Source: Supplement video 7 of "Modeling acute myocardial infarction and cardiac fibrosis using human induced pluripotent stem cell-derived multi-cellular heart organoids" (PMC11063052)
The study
The authors grow two kinds of organoid from human induced pluripotent stem cells, cardiac organoids (COs, mostly cardiomyocytes) and heart organoids (HOs, cardiomyocytes with fibroblasts and endothelial cells). They expose them to chemical ischemia (50 µM cobalt chloride in glucose-depleted medium), with or without a 72 h "reperfusion" in medium rich in glucose and calcium, and compare them with untreated controls.

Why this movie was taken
It is probably one of the real-time calcium transient recordings used to analyse beating. A single organoid is seen in one panel; green is presumably a calcium-sensitive fluorescence (brighter when calcium rises; the indicator is not named in the text available). The caption does not give organoid type or treatment. From the file order it may be a CO under ischemia, but this is unsure. The paper says beating was monitored for 20 s; no clock or scale bar is visible in the first and last frames.

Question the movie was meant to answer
Does the organoid's calcium signal change over time, and if so with what rate, regularity and spatial pattern?

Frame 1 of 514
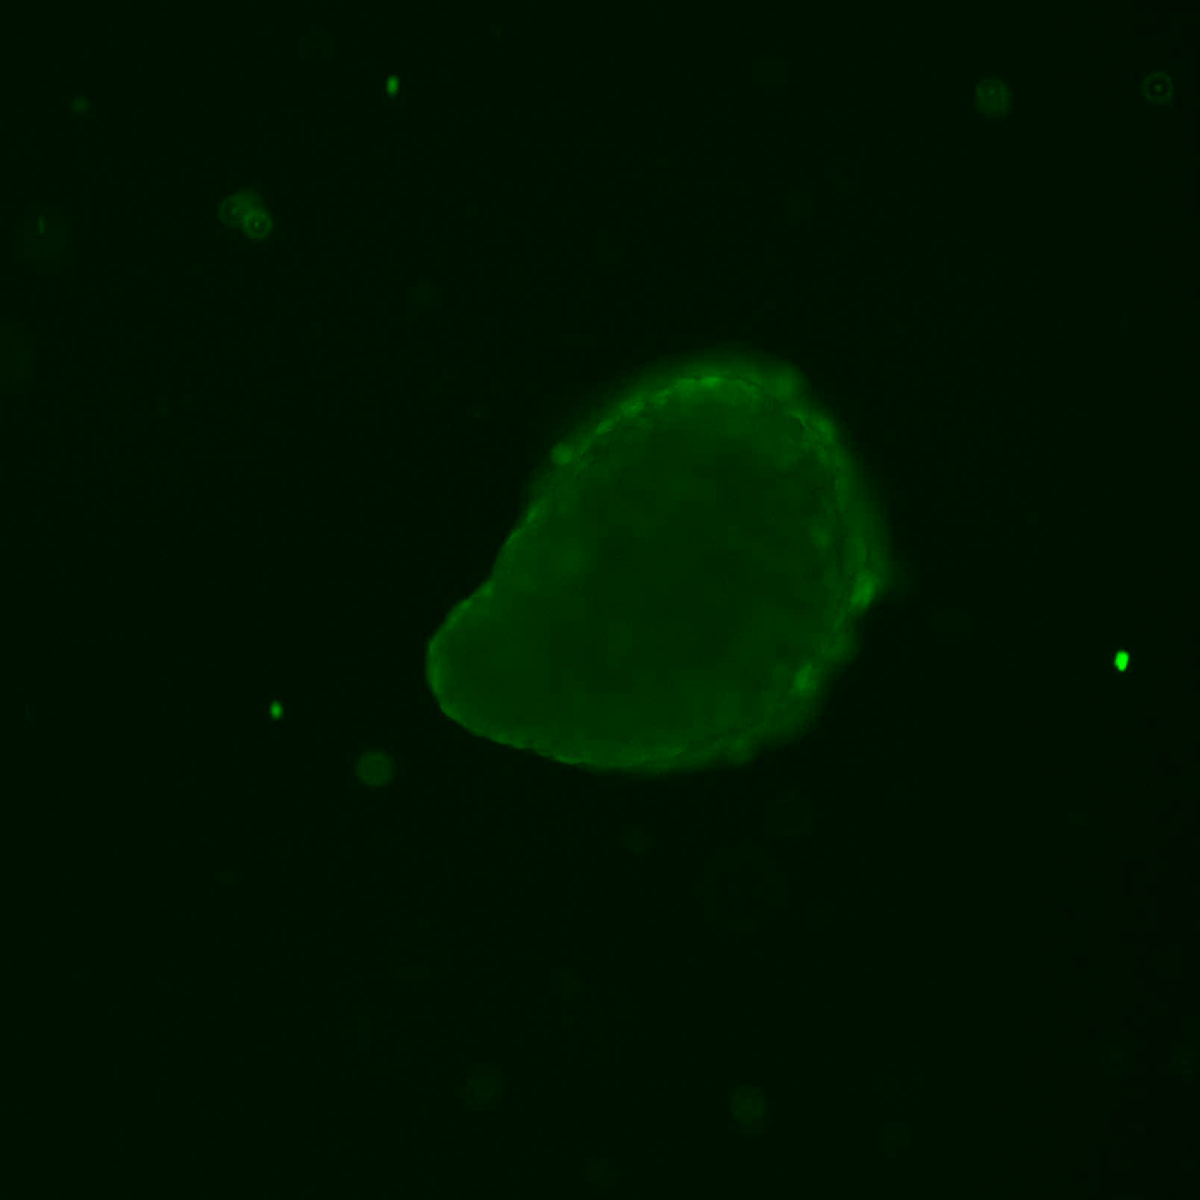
The organoid is a compact ball of iPSC-derived cardiomyocytes, possibly with fibroblasts and endothelial cells, since its type is not stated. In such tissue, immature cardiomyocytes usually depolarise spontaneously. Calcium enters through L-type channels, triggers further release from the sarcoplasmic reticulum through ryanodine receptors and activates the myofilaments, then is cleared by SERCA and the sodium-calcium exchanger. Gap junctions pass excitation between cells, so a healthy organoid flashes and contracts almost as one. The presumed calcium indicator lets the recording test whether that cycle runs, how regularly, and whether the whole tissue takes part. If this organoid was made ischemic, cobalt would have mimicked hypoxia by stabilising HIF-1α, while glucose depletion limited the ATP needed for calcium pumping.

At this moment the organoid gives a low, fairly even signal through its body, which tapers into a blunt lobe. This would fit diastole, but one frame cannot separate rest between beats from silence. Surface cells form a brighter rim, with a few brighter spots on the broad side; these could be calcium-loaded, perhaps stressed cells, but better dye loading at the surface and poor light escape from the core could also explain them. Rounded bodies outside are probably shed cells or debris, and do not establish injury.

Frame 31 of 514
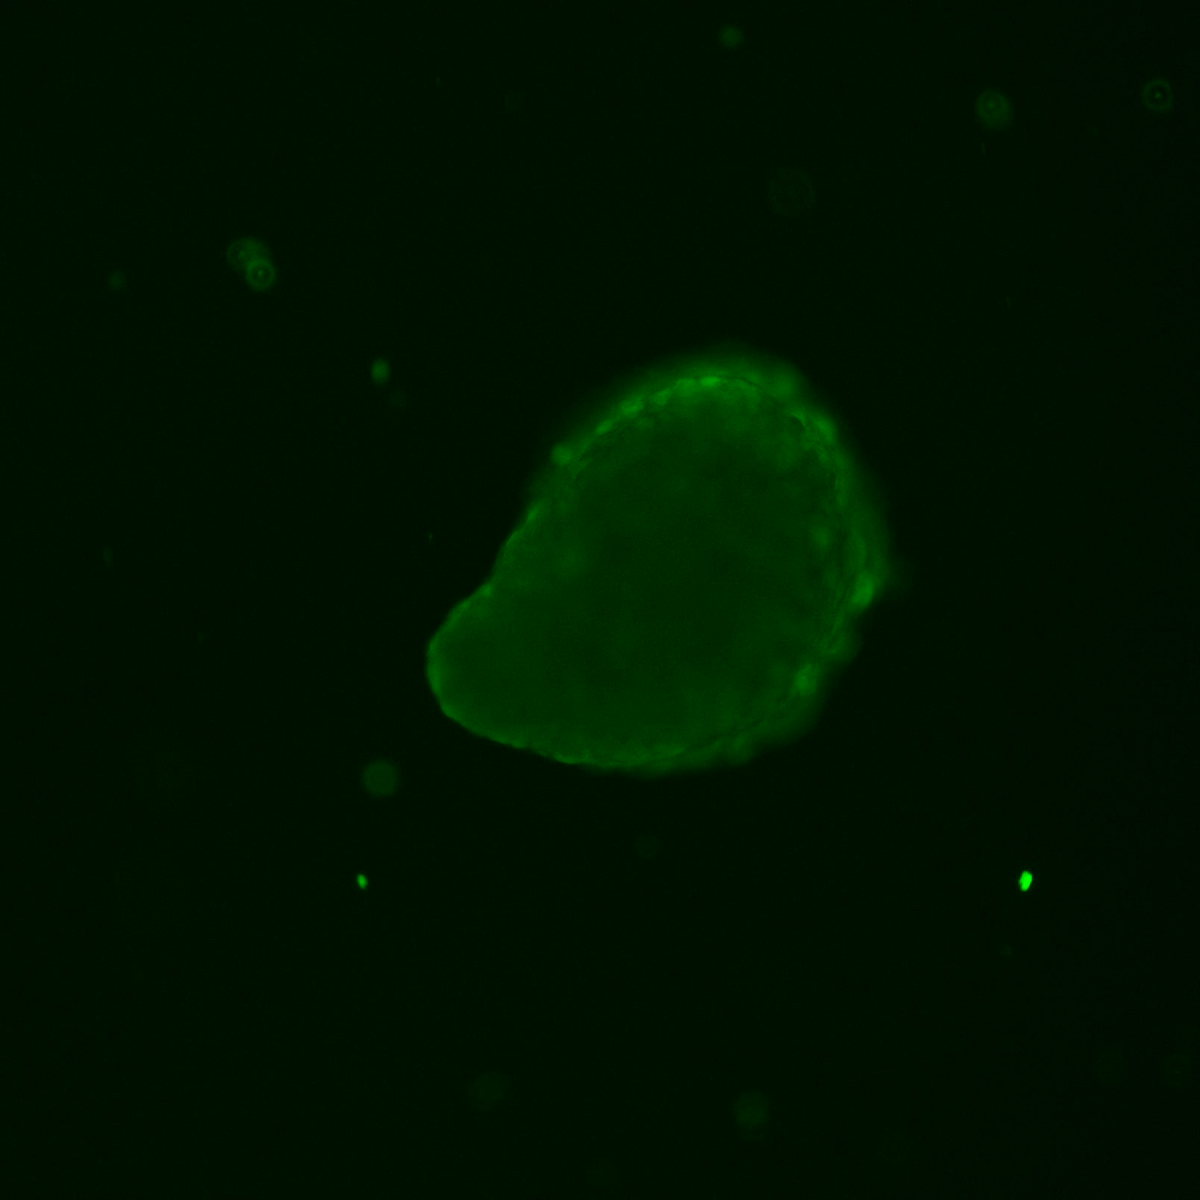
The cardiomyocytes fire one tissue-wide calcium transient in this interval, so the low signal in the first frame was not silence. That frame probably held the last tail of an earlier beat, since its slight excess, shaped like a normal tail, drains within about five frames. Calcium then rests until frame 18, is half raised at frames 19–21, peaks at 22–24, is already falling by 25–26, and has lost about nine tenths of its rise by frame 31. Body, lobe and rim all brighten while the drifting bodies outside do not, which argues against a lamp fluctuation and suggests that gap junctions still couple most of the tissue. If the movie spans the reported 20 s, the event lasts about half a second.

The rise probably reflects L-type entry plus ryanodine-receptor release, and the quick fall shows that calcium is still cleared, presumably by SERCA and the exchanger. The upper rim more than triples its resting signal while the lobe does not quite double; dye loading alone would not change that ratio, though stray light could dilute it in the lobe. The wave's origin is unresolved. The myofilaments do respond: the rim cells slide toward the lobe by about 1% of the organoid's length and the lobe tip shifts by less, with the motion peaking about 0.1 s after calcium.

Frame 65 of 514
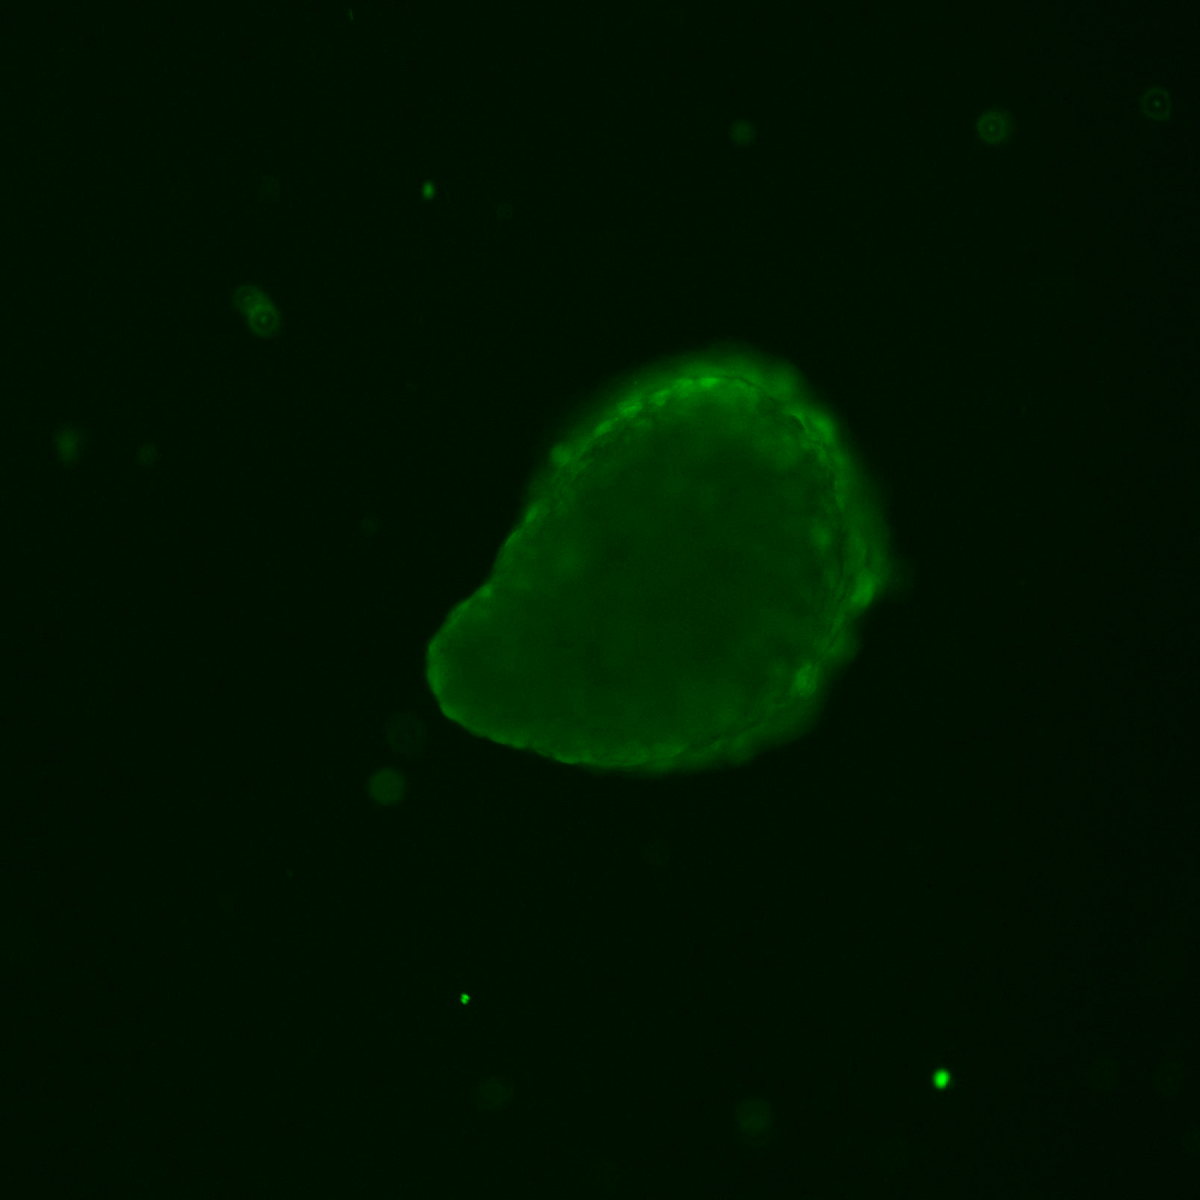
The cardiomyocytes fire a second tissue-wide calcium transient, so the first was not an isolated discharge and the organoid is probably pacing itself. The last of the earlier calcium drains away by about frame 37, the tissue rests through frame 55, calcium is already most of the way up at frames 56–58, peaks at 59–60, and by frame 65 about a quarter of the rise remains. The upstroke therefore takes no more than about five frames, as expected when coupled cells depolarise and release stored calcium nearly together; clearance is also quick, with a short tail.

The two onsets lie 37 frames apart, or about 1.4 s (near 42 beats per minute) if the movie spans 20 s. One interval cannot establish regularity. The upper rim of the broad end again peaks highest and the lobe joins in more weakly, so this pattern is a stable property of the tissue or its optics; it does not locate a pacemaker. The tissue again twitches slightly after the calcium peak, so excitation is still coupled to contraction, although the force cannot be read.

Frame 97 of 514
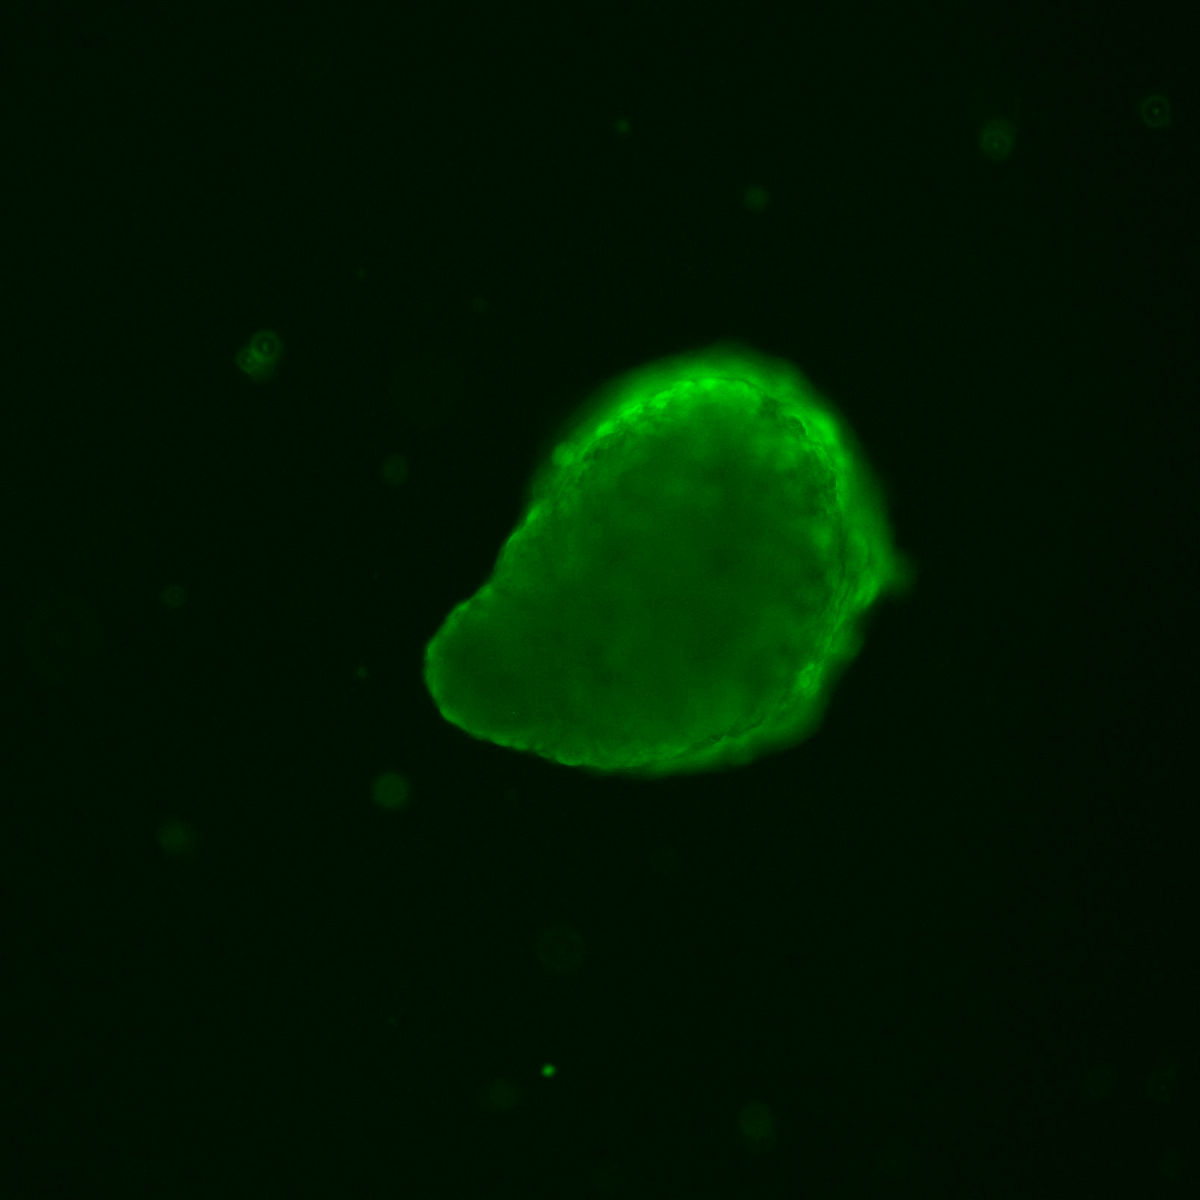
The cardiomyocytes fire a third tissue-wide calcium transient after a full rest. The tail of the second beat fades by about frame 76, and calcium then stays flat and low through frame 93, with no partial or local event visible. At frames 94–95 it is about half raised, and by frame 97 the body, rim and lobe are all bright. This quiet phase suggests that SERCA and the exchanger restore resting calcium well before the next beat. Meanwhile, the pacing cells probably drift toward threshold through HCN current, spontaneous store release, or both; the indicator does not report voltage.

The three onsets fall at about frames 19, 56 and 94, giving intervals of 37 and 38 frames. If the movie spans 20 s, that is about 1.5 s, or 41 beats per minute. The rhythm looks regular so far. The upper rim again leads in brightness, and the wave's origin remains unresolved. Rim and lobe shift slightly again, lagging calcium, so this beat also drives a small contraction.

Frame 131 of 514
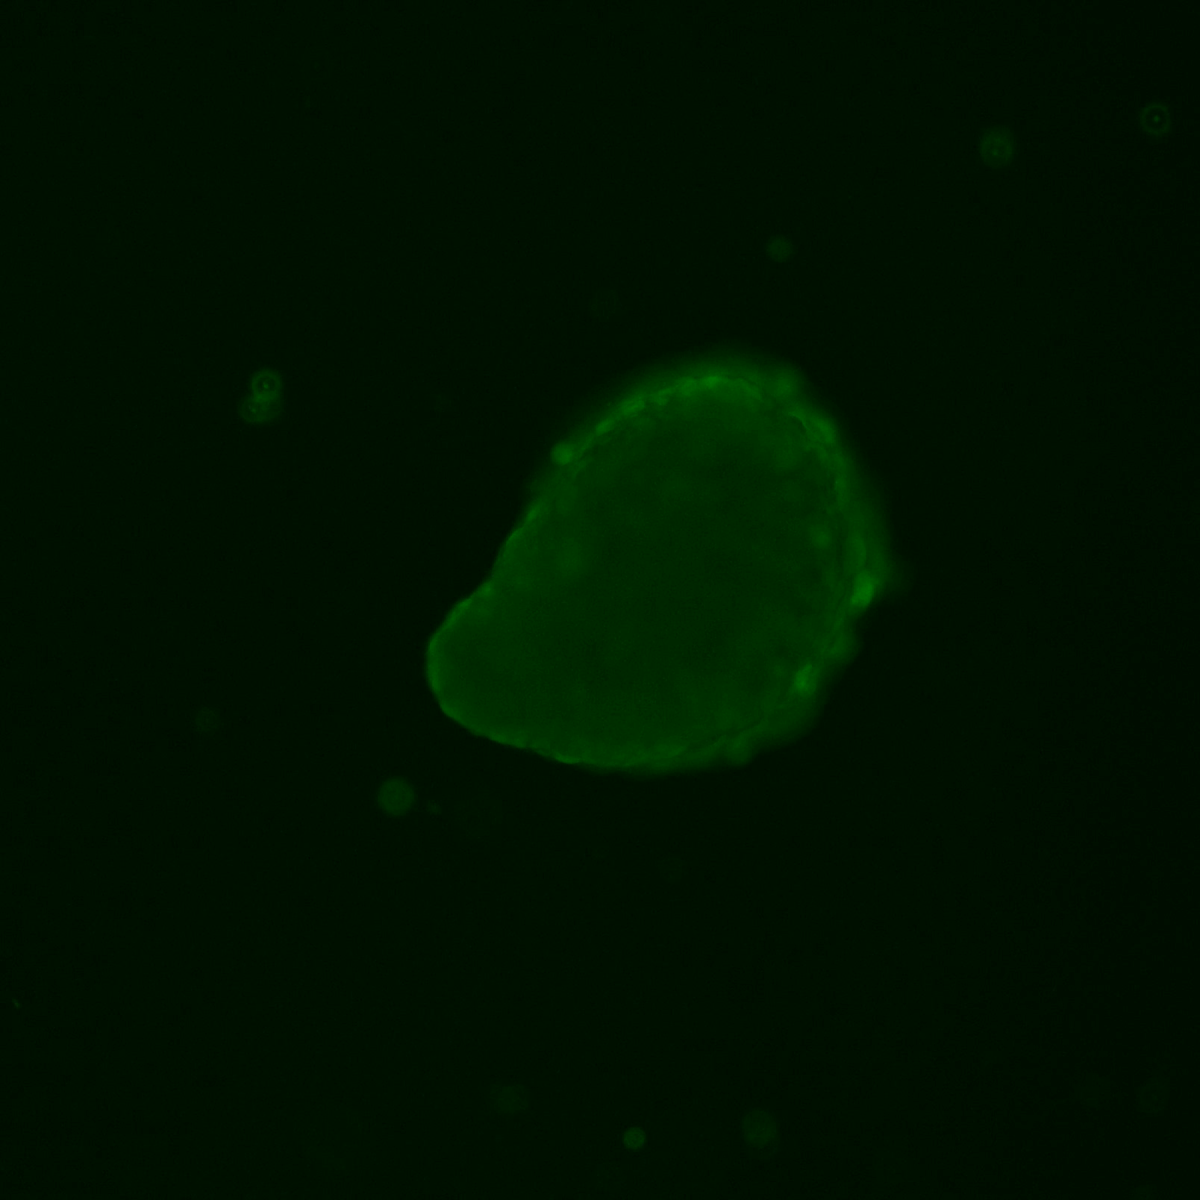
The cardiomyocytes finish clearing calcium from the third beat and then stay at rest, with no new transient by frame 131. Most of the signal falls between frames 97 and 103, when about a quarter of the rise remains, and the baseline returns by about frames 108–111. If the movie spans 20 s, most of this clearance takes about 0.25 s. SERCA and the exchanger therefore still work fast enough to leave a long diastole, which argues against severe energy failure but does not exclude milder ischemic stress.

The silence fits the earlier rhythm, since a beat about 38 frames after the last would start near frames 130–135. A few cells along the broad side stand out at rest because their resting signal is high. Their signal swings with the beat by about as much as their neighbours', so the change is smaller only as a fraction of rest. They may be non-myocytes or injured cells with high resting calcium, lit partly by beating cells around them, or simply myocytes with heavier dye loading. No local discharge spreads from them here.

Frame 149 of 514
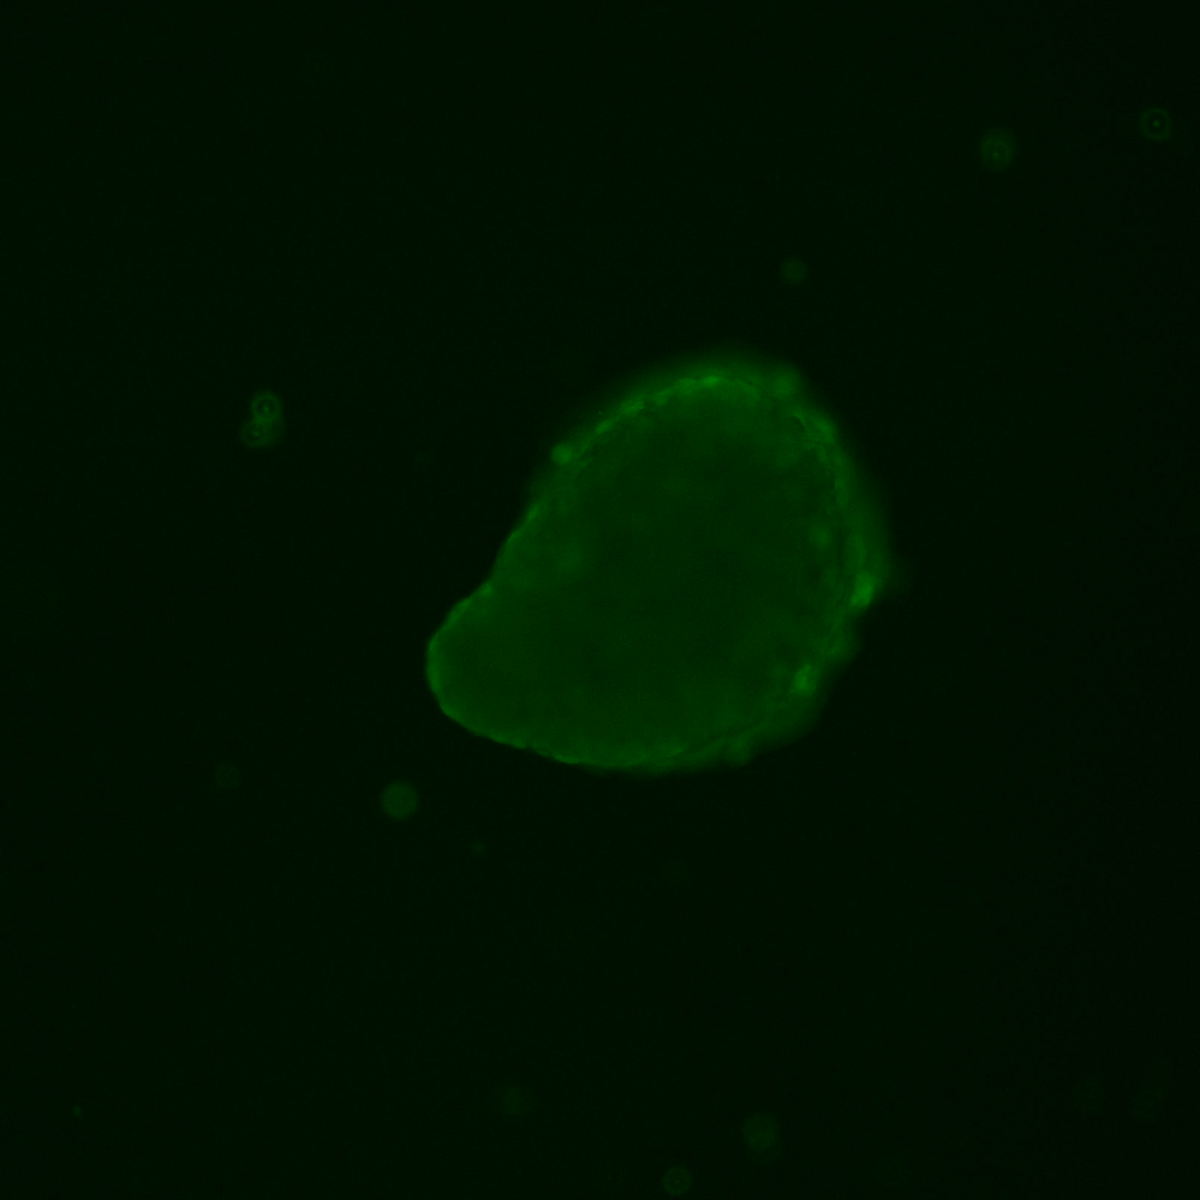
The cardiomyocytes fire a fourth tissue-wide calcium transient, inside the window predicted from the earlier beats. Body, rim and lobe go from rest at frames 131–132 to high calcium at 133–135, so the upstroke takes about 0.1 s or less if the movie spans 20 s. The whole tissue joins within that time, consistent with fast gap-junction conduction and nearly synchronous L-type entry and store release, but too fast here to show where the wave starts.

Calcium is only slightly lower at frame 137, drops sharply by frame 140, then drains more slowly to near rest by frame 149. This probably reflects the end of store release and strong pumping by SERCA and the exchanger, which slows as calcium falls; dye kinetics may lengthen the tail. The lobe looks dimmer than the rim throughout, but as a fraction of their own peaks the two fall together, so clearance is not visibly faster in either. Three intervals of 37–39 frames now support a regular pacemaker. Rim cells have barely slid when calcium is first high and are most displaced near frame 139, when calcium has already fallen by more than half, so contraction clearly follows the calcium rise.

